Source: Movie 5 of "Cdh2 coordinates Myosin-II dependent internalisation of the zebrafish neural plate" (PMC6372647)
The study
The authors use live confocal imaging, mutants, a morpholino and a myosin inhibitor to ask how cells of the zebrafish neural plate in the prospective hindbrain move inside the embryo as the plate becomes a solid neural keel, and what the adhesion protein Cdh2 (N-cadherin) and Myosin-II do in this.

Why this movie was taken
To follow Myosin-II in a living, unperturbed embryo. It is one transverse-view time-lapse of a wild-type ("wt") transgenic Tg(actb1:myl12.1-GFP) embryo; green is Myosin-II:GFP. Single panel, dorsal apparently at the top. The cyan arrowhead marks the midline, "ov" marks the otic vesicles (hindbrain landmark), and yellow arrows are the authors' annotations. A thin non-neural layer, the EVL, covers the neural tissue dorsally. Frames are stated to be 5 min apart; the text describes such movies as covering about 11-14 hpf, but the 15 frames of this file may not match that exactly. No clock or scale bar is visible in the frames supplied.

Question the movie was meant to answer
Where is Myosin-II in the neural tissue during the plate to keel transition, and does its distribution change over time?

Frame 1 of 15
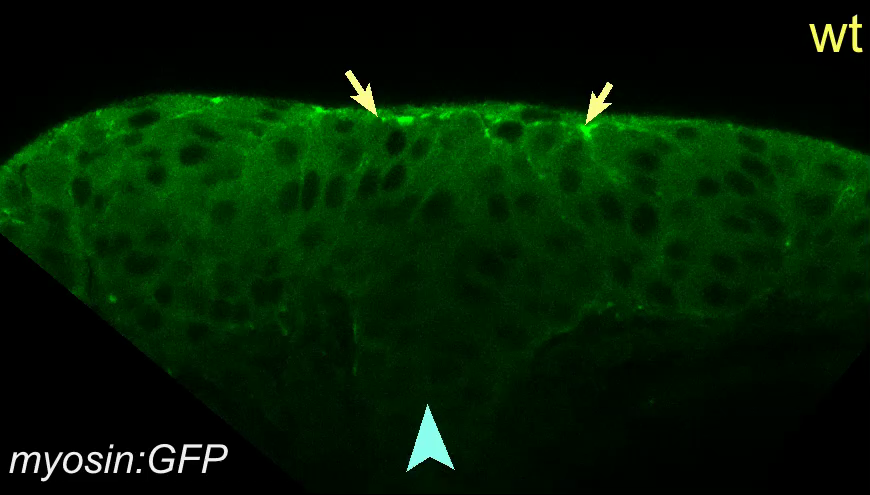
The tissue is the neural plate of the prospective hindbrain, a multilayered sheet that must narrow and thicken into a solid keel before any lumen opens. From other work, its two halves converge on the midline while cells fold inward, those nearest the midline internalising first. Cdh2 (N-cadherin) couples the cells, and Myosin-II pulling on cortical actin could shrink their superficial ends or tension the surface. The GFP is fused to a myosin regulatory light chain, so bright spots report where myosin is concentrated, not how hard it pulls. The movie asks where that happens, and whether the place changes as the plate folds.

The tissue is still at plate stage: broad, with an almost flat dorsal surface and no midline groove. Myosin is already polarised, with intense, discontinuous patches lining the superficial edge of the medial plate between the arrows, while cell bodies carry diffuse cytoplasmic signal around dark nuclei and only faint membrane lines. Several nuclei beside the midline are elongated and tilted, suggesting that their cells are stretching inward. The patches probably mark the superficial ends of neural cells, but the EVL lies so close that some could belong to it. Dimness at depth is probably partly optical, so weak deep myosin cannot be excluded.

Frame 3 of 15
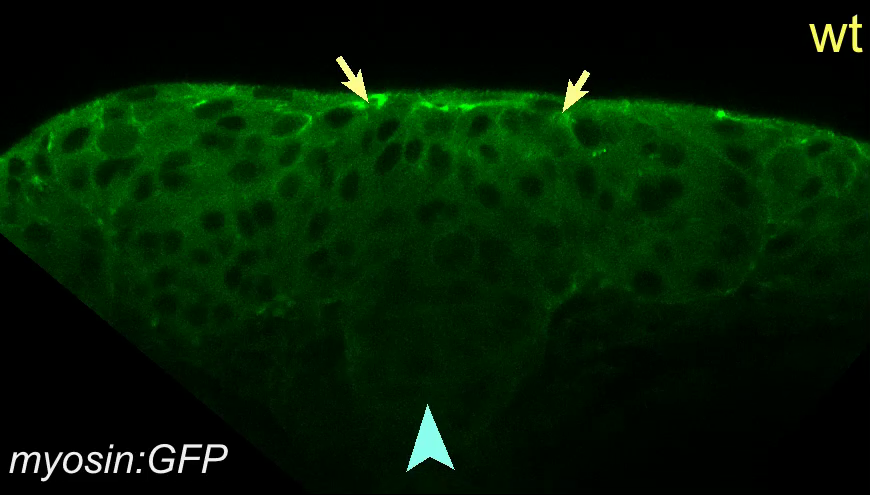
The plate keeps its myosin concentrated at the superficial surface of its medial part while the pattern within that band is reshuffled. The individual patches brighten, fade and merge between frames, and the broken row now includes a longer streak near the midline. Turnover at five-minute scale fits actomyosin assembling and disassembling in cell cortices, although cells slipping through the optical section would look similar.

The brightest streak now runs beneath a thin layer holding a flattened nucleus, probably the EVL. This places much of the myosin at the EVL–neural interface and strengthens the case for superficial neural ends, without excluding the EVL's inner face. At the right-hand arrow, myosin briefly extended inward between two cells, then faded, so no lasting deep enrichment has formed.

The surface remains flat, but the plate is already converging: its two faint lateral borders move toward each other, closing the distance between them by about 8% in ten minutes. Drift would carry both borders the same way, so it cannot explain this, though a changed section could contribute. The marked interval narrows by a similar fraction, so nothing yet suggests that the medial surface shrinks faster than the whole plate.

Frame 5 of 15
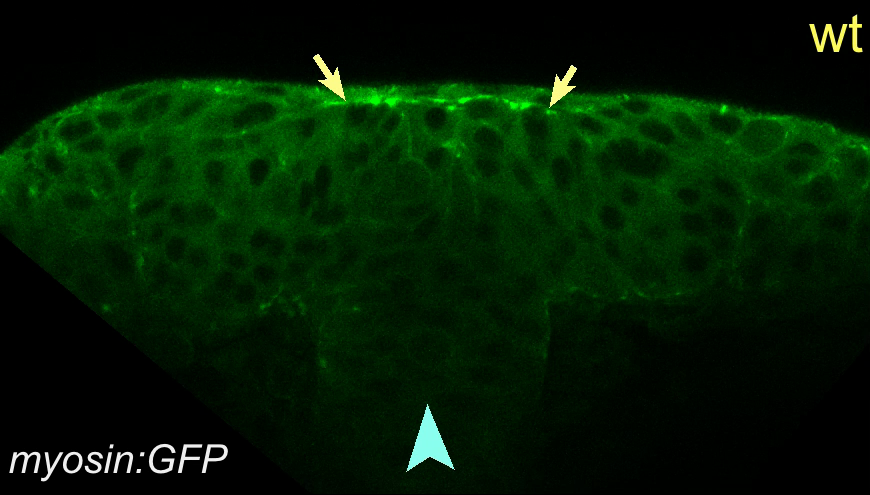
The medial plate now joins its scattered myosin patches into a nearly continuous superficial band, with a first clear focus of enrichment beneath it. The band follows the tops of neural cells under the EVL, as expected if cortical actomyosin is linking up from cell to cell, although the EVL's inner face could still contribute.

Just below the surface near the midline, a bright myosin spot appears within five minutes where only faint cell borders were seen before, with steep membrane lines running inward around it. The diffuse border signal of the previous frame lay between other cells to one side, so it need not be the source. Probably these cells are elongating inward and their contacts or narrowed ends are gathering myosin, but one focus in a single section does not establish a lasting deep shift.

The plate's myosin-lined lateral borders move inward from both sides over successive frames, strengthening the evidence for convergence. The arrow-marked interval does not keep narrowing, so surface constriction is not yet evident. A large rounded cell near the midline without a dark nucleus is probably in mitosis.

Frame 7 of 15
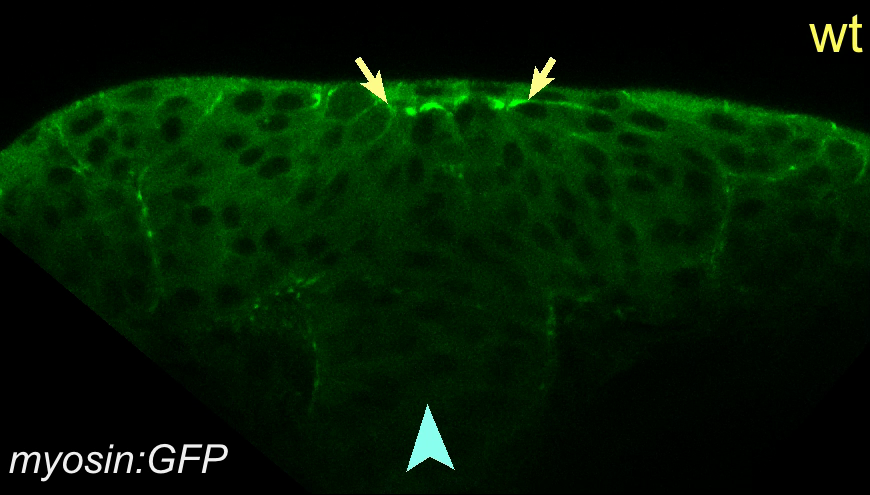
The medial plate is now narrowing its superficial surface, the step missing until now. The arrow-marked domain loses roughly 30% of its width, most of it in the first five minutes, while the plate's lateral borders move in proportionally far less. Convergence alone therefore does not explain it; superficial ends are probably shrinking, or their cells leaving the surface.

The myosin band breaks into fewer, intense patches, one arching over a cell beside the midline, as expected if contracting cortices gather actomyosin. A thinner streak still runs laterally beyond one arrow. These patches now lie farther beneath the still-flat EVL, strengthening the case that they belong to neural cells whose surface is beginning to sink. Flanking nuclei tilt toward this zone, suggesting cells elongating around it.

The subsurface midline focus persists as weaker, slightly deeper puncta, perhaps carried inward by internalising cells. Two large, rounded cells just outside the domain, outlined by myosin, are probably mitotic.

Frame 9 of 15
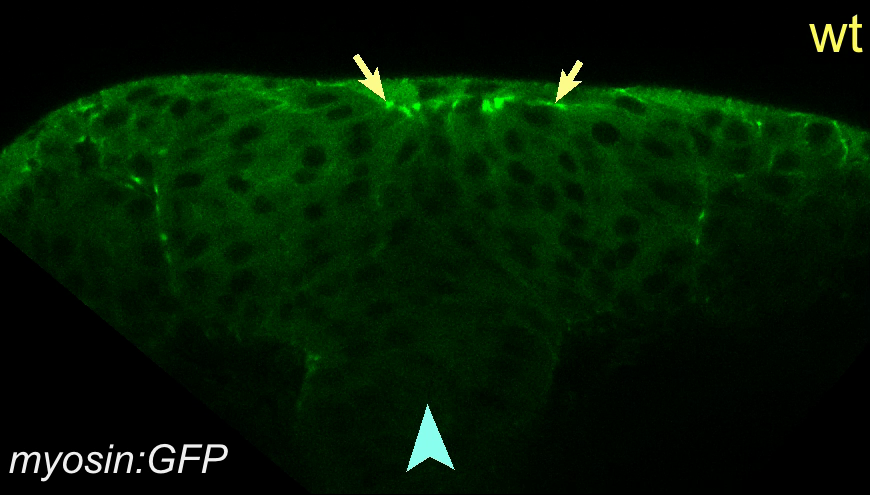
The medial plate keeps its myosin superficial and gathers it into compact clusters on either side of the midline, with weaker foci between them. Small curled myosin outlines appear in one cluster before becoming dense spots. From the clusters, faint membrane lines funnel inward between steeply oriented nuclei. This fits cells with narrowed superficial ends, probably drawn together by cortical actomyosin, although single cells cannot be traced. One EVL cell over a cluster carries strong, even signal, so the diffuse glow there is probably not neural.

The myosin domain stops shrinking rather than truly spreading. The arrow-marked interval barely changes and then jumps by about a quarter, but the far arrow now includes a thin lateral streak that was left outside ten minutes ago. The dense clusters themselves span nearly the same width as then, within about a tenth. The earlier narrowing therefore stands, and perhaps lateral cells now enter the domain about as fast as medial ones leave it.

Convergence continues, with both myosin-lined lateral borders nearer the midline, mostly in the last five minutes. The deep edge of the tissue flanking the midline also lies lower, compatible with thickening into a keel. The subsurface midline puncta are no longer evident, so they do not yet support a lasting inward shift of myosin.

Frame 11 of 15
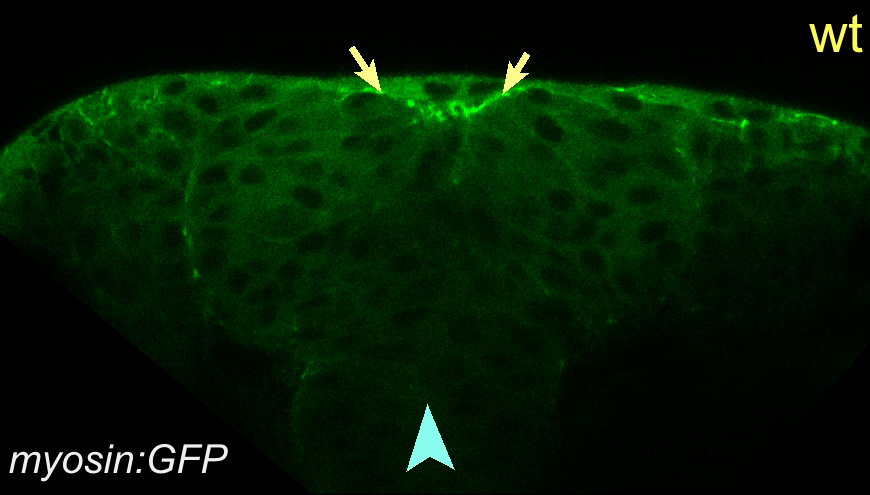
The medial plate is now folding inward at the midline, its paired myosin clusters merging into a single band that lines a shallow groove. After five minutes the band dips on either side of a rounded midline cell that still bulges toward the EVL. Five minutes later that bulge is gone, probably internalised though it may have left the section, and small ring-like myosin outlines, about half a nucleus wide, crowd the groove floor, as expected of narrowed superficial ends.

The dense myosin keeps its width while the dips form, then loses about 30% of it in the last five minutes, as the clusters merge. The distance between the plate's lateral borders falls only about 6% over the whole ten minutes, so surface constriction combined with cell internalisation remains the best explanation.

Away from the midline, most elongated nuclei now lie across the plate rather than along its depth, so the lateral cells appear to be tipping toward the midline as the centre folds. The deep edge beside the midline lies lower still, as expected of a thickening keel.

The EVL stays flat outside while its nucleated cells occupy the dip, so the band more convincingly belongs to neural cells. From the groove floor, a fainter myosin line runs inward to a small spot, perhaps marking contacts between internalising cells. Like the earlier subsurface focus, it is a minor extension; myosin remains predominantly superficial.

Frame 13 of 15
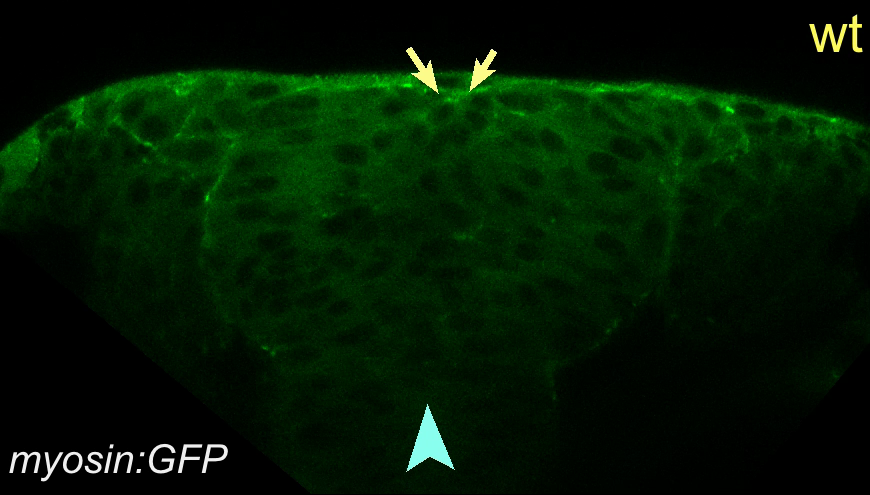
The neural plate is finishing the closure of its groove, and its superficial myosin domain collapses to a remnant at the midline. The arrow-marked interval narrows by about a third in five minutes, then by more than half in the next five, while the myosin-lined lateral borders close by only about a tenth. Convergence therefore cannot account for it; superficial ends have probably shrunk and their cells moved inside.

The ring-like outlines first condense into a few bright foci in a V-shaped groove, with nuclei fanned out beneath. The groove then flattens and the foci give way to a small, dim patch above crowded, rounded nuclei. Myosin probably disperses as the last superficial ends internalise, although the changed cell pattern suggests some shift in section.

The midline line leading inward is lost, so it was not a lasting extension. A faint, short myosin streak now lies much deeper near the midline, perhaps where cells from the two sides meet, but it needs to persist. A thin myosin line remains under the EVL beside the domain.

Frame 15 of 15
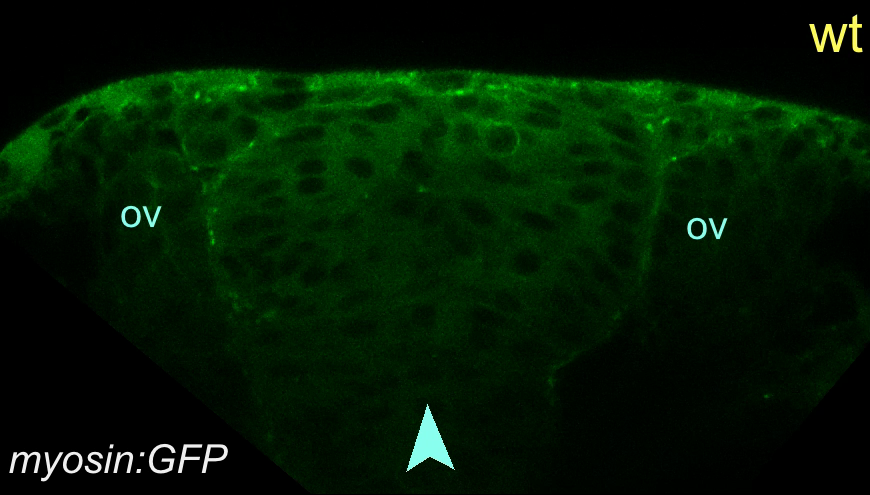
The tissue is now a solid keel, and the groove with its paired superficial myosin clusters is gone. The authors mark no myosin domain in these last two frames. A bright streak flares just to one side of the midline under the EVL, then gives way within five minutes to smaller, dimmer spots. It could be remnant neural cortex or the EVL's inner face. Flattened nuclei now lie under the EVL on both sides of the midline, where steep nuclei had fanned beneath the groove.

Deeper, almost all elongated lateral nuclei lie across the keel, as expected of cells reaching from its outer edge toward the midline. The faint deep streak seen earlier did not persist. A small spot appears nearer the surface in the last frame only, so it is a new, brief enrichment rather than the streak's remainder. This movie therefore shows no sustained deep midline myosin, though dimness at depth limits that conclusion. The myosin-lined lateral borders, facing the otic vesicles, close by only about 5%, roughly half the previous change, so convergence has slowed. A ring of myosin outlines one rounded cell near the midline; its dark nucleus is still visible, unlike the probable mitotic cells seen earlier, so it is not clearly dividing.

Overall, myosin was superficial and medial, clustered while the groove folded, then dispersed as it closed, consistent with superficial constriction but not proof of it.

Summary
The hindbrain neural plate folds inward without opening a lumen: cells converge on the midline and leave the surface, and Cdh2-coupled cortices carry actomyosin that could shrink their superficial ends. Times assume 5 min per frame.

At 0-20 min the plate was broad and flat, already converging, and scattered myosin patches beneath the EVL joined into a nearly continuous medial band. By 30 min the marked domain had lost about 30% of its width; the dense myosin then held its width until 45 min while gathering into clusters on either side of the midline. By 50 min these merged along a shallow groove crowded with ring-like outlines, and the dense myosin narrowed by another 30%. At 50-60 min the groove closed and the domain collapsed to a dim remnant. Lateral nuclei meanwhile turned from mostly steep to lying across the tissue. By 70 min a solid keel lay between the otic vesicles.

The plate's lateral borders closed steadily, by nearly 40% over the whole movie, far less than the myosin domain did. Superficial constriction and internalisation probably explain the difference, but single cells were not traced.

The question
The movie answers the question partly. Myosin-II is concentrated at the superficial edge of the medial plate (frames 1-5), becomes clustered (frame 9), lines the groove (frame 11), then shrinks to a remnant (frame 13); the keel has no marked domain (frames 14-15). Its distribution therefore clearly changes. Weaker enrichment also marks the lateral borders. In the paper's companion movie of a Cdh2-depleted embryo, superficial myosin stays spread over a wide surface and no compact midline cluster forms.

Subsurface midline signal appeared only briefly (frames 5-7, 11 and 13), with one new spot in frame 15, so sustained inward relocation is not shown; dimness at depth could hide it. The EVL's proximity, a single section and one embryo limit assignment to cells. Myosin's location does not establish force or necessity.

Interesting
First, myosin clusters formed on either side of the midline before merging (frames 8-11). Two bilateral groups of cells might constrict separately, then meet. I am moderately sure of the pattern, less of its meaning. Mosaic membrane labelling with myosin imaging in full volumes, then laser cuts of one cluster, would test this.

Second, beaded myosin persists along the lateral borders, including those facing the otic vesicles (frames 5-15). It could tension the neural cells' outer, probably basal, ends or belong to neighbouring tissue. The enrichment is clear, its owner uncertain. Laminin staining, tissue-restricted myosin reporters and recoil after laser cuts would help.

Third, the dense myosin narrowed in steps, with a pause at about 30-45 min although the lateral borders kept closing. Lateral cells might enter as fast as medial ones leave. Other work finds single-cell surface oscillations of 2-3 min and 5-10% of area here [PMC12509490], too fast for 5-min frames to resolve, so this pause is not evidence of them. Confidence is low, because section shifts could mimic it. Volumes every 10-30 seconds, with superficial areas tracked cell by cell in several embryos, would separate these.

